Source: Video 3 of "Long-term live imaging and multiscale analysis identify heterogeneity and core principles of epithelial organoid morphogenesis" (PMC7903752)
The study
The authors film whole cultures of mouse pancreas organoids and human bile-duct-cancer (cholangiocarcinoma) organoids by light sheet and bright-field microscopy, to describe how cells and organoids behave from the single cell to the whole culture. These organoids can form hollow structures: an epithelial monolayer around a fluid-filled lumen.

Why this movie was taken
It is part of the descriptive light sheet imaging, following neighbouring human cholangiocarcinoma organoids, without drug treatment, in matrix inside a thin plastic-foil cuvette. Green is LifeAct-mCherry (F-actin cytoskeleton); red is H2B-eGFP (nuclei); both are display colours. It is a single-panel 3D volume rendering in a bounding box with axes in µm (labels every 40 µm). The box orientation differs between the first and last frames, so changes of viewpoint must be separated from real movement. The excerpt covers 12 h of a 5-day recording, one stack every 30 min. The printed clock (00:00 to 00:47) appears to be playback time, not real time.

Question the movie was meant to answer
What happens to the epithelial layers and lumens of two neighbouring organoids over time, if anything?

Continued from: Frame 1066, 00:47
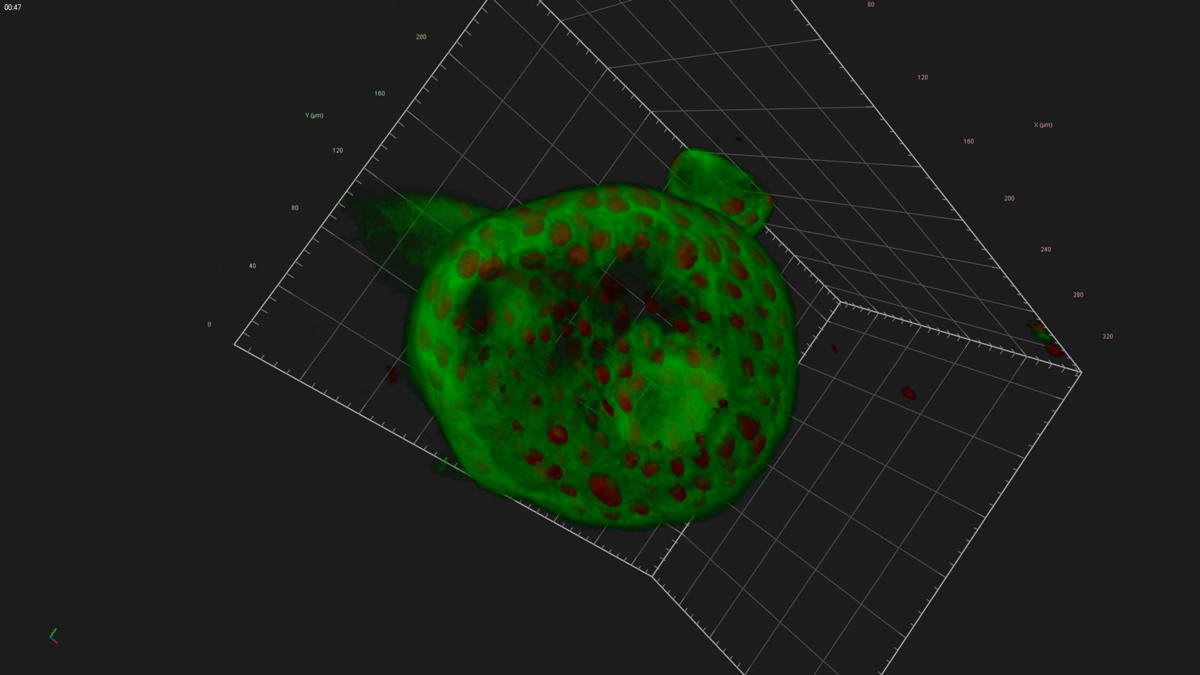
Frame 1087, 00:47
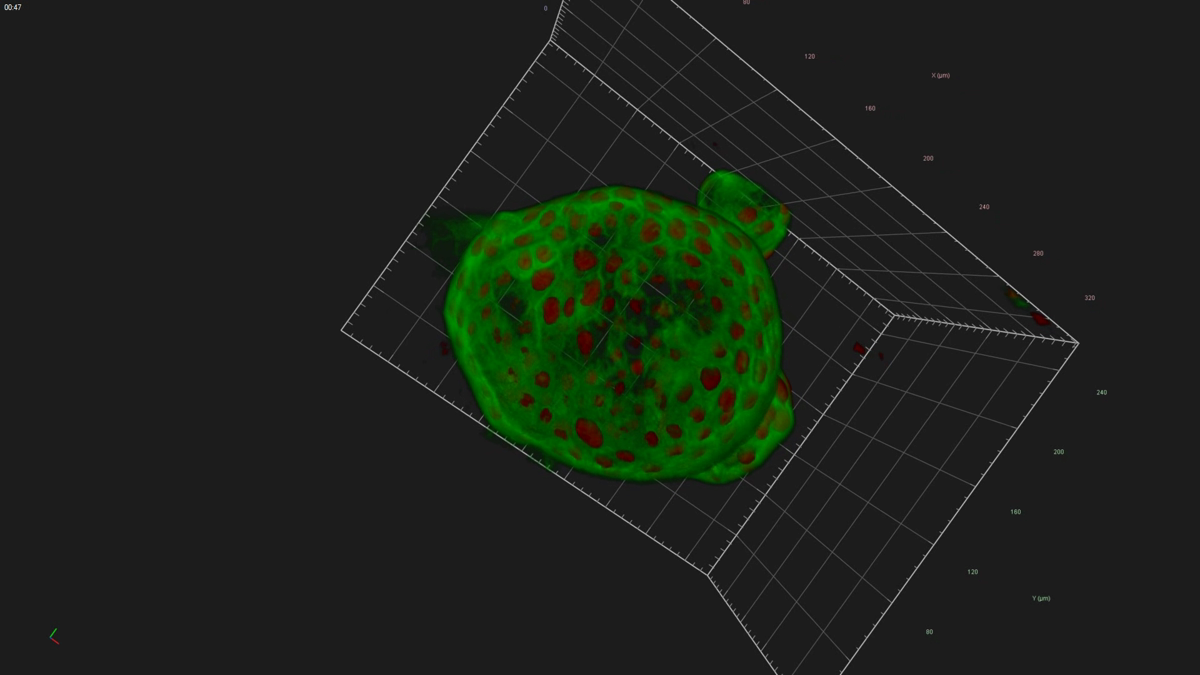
The organoids don't change here: the clock is still held at 00:47, and the turning view and restored near wall account for the differences. What this adds is a fuller look at the merged epithelium. Its F-actin outlines polygonal cells around whole nuclei, most clearly along the shoulder near the small attached organoid, and no septum or waist interrupts the shell. That supports a continuous shared monolayer, although the near wall increasingly hides the lumen.

Several nuclei in the restored wall now look large, and the biggest one noted earlier stays larger than its neighbours as the view turns. Real variation in nuclear size, common in carcinoma cells, is therefore likelier than nearness alone.

A neighbouring organoid comes out from behind the shell, probably the third one. A clear crease and its own F-actin edge separate it, so contact has not visibly become fusion there, unlike in the merged pair. Dark patches in the shell still contain nuclei, again fitting weak LifeAct signal or a partly cut wall rather than rupture.

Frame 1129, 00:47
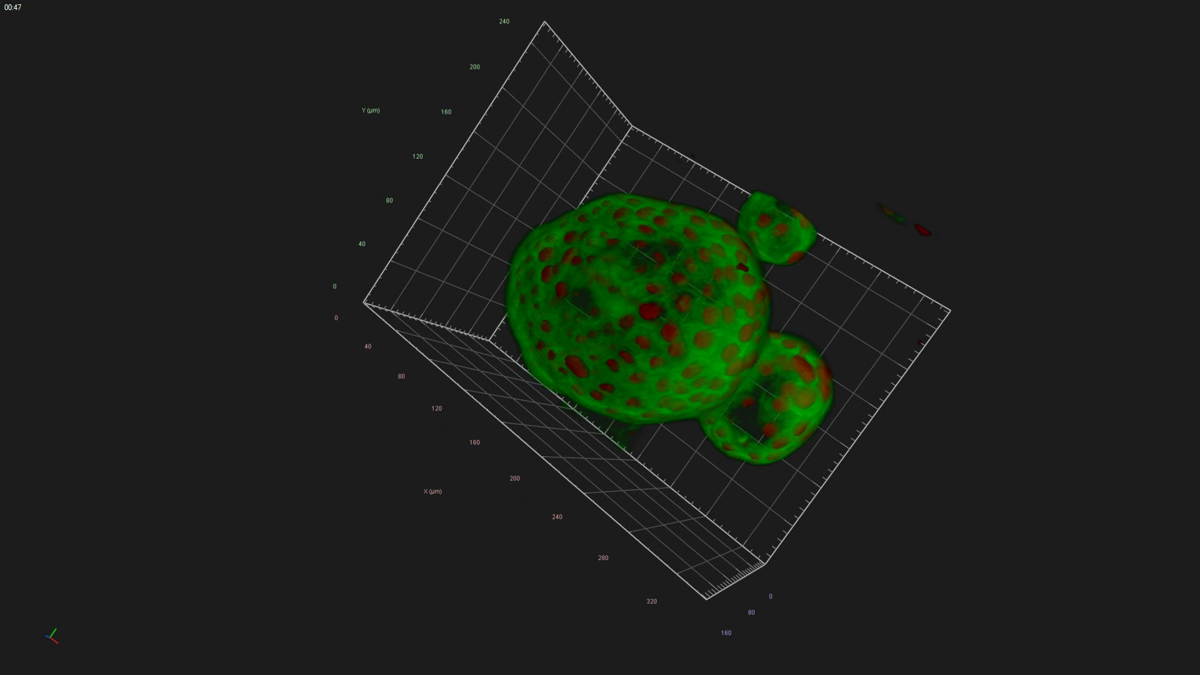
The organoids don't change here: the clock is still held at 00:47 and only the view turns, but it now shows the merged epithelium beside two neighbours that haven't visibly fused with it. From this side the merged shell is still one ovoid layer of F-actin-outlined, nucleated cells with no waist, extending the evidence for a shared monolayer.

The third organoid, mostly hidden before, shows its own nucleated wall around a dark lumen. The shell's outline runs unbroken past it, with a sharp crease between them. After touching since the start, the two still appear to be separate epithelia, so contact alone doesn't guarantee fusion; a broad, stretched septum like the merged pair's may be needed, though that is a guess. The contact face is hidden, so a small opening can't be excluded.

The smaller neighbour, probably the fourth organoid, meets the shell only at a narrow crease, so calling it "attached" was too strong. At least two nuclei stay unusually large from this angle, further supporting real size variation.

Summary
Bile-duct-cancer cells form a junction-bound monolayer around a fluid-filled lumen; wall shape probably reflects luminal pressure balanced against actin-based tension. From clock 00:00, two organoids share a waist, but an F-actin-rich septum separates their lumens, its paired actin lines fitting two apposed monolayers. Through 00:17 both lumens expand while the septum stays whole, and the pair lengthens by about 10%, as expected of fluid secretion. At 00:20 a small hole opens in the septum near one notch; by 00:22 it spans much of the face, and by 00:23 the cut edge has parted. The remaining wedge shrinks to a knob by 00:34 as the waist rounds out and the pair shortens slightly, its cells probably drawn into the outer wall. One rounded shell then persists to 00:47. Two neighbouring organoids stay visibly distinct.

The clock follows recording position; backward stretches are replay, not re-separation. If 12 h spans 47 steps, each is about 15 min, or 30 min if each is one stack, so breakthrough takes roughly one to two hours.

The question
The two epithelia join: their shared partition opens, the lumens merge, and the walls become one continuous shell. The movie answers this clearly for the outcome and only partly for the mechanism. The cut views are decisive: an unbroken septum at 00:18 and 00:19, a hole at 00:20, a large opening at 00:22 and a nearly smooth wall by 00:34. At 00:47, restoring the near wall reveals no septum or waist from several angles. How the organoids first adhered predates the excerpt. What triggers the hole, and where each septal cell goes, is not resolved. Tension and pressure remain inferred. In pancreatic spheres and MDCK cysts, rising pressure drives neighbouring lumens to fuse in competition with cell-cell adhesion [PMC12238380], but those lumens lie within one cyst rather than in two separate organoids.

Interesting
1. A patch with little LifeAct signal lies beside the future breach from the first cut view, and two elongated nuclei sit in it by 00:16. The hole opens next to them, and the spacing to their nearest neighbour then falls by about half by 00:22. This could mark a weak, actin-poor corner, whose cells are pulled in as the septum retracts. Confidence is moderate to high for the timing and low for cause, from one event. Filming more fusions with junction and myosin reporters, or laser-cutting chosen septal sites, would test it.

2. The septum opens abruptly, then its remnant shrinks slowly while the wedge's nuclei spread along the wall. This suggests fast recoil followed by slower absorption of cells. Confidence in the two speeds is fairly high; absorption is probable, but some cells could be shed, and the nuclei seen through the hole belong mostly to the wall behind. Photoconverting septal cells, with a death reporter and myosin inhibition, would test it.

3. The third organoid touches the larger one throughout without visible fusion. A broad, stretched interface may be needed, or residual matrix may block joining. Confidence is moderate for the lack of fusion, since the contact face is partly hidden, and low for either cause. Comparing contact area, laminin and lumen pressure across many pairs would test it.

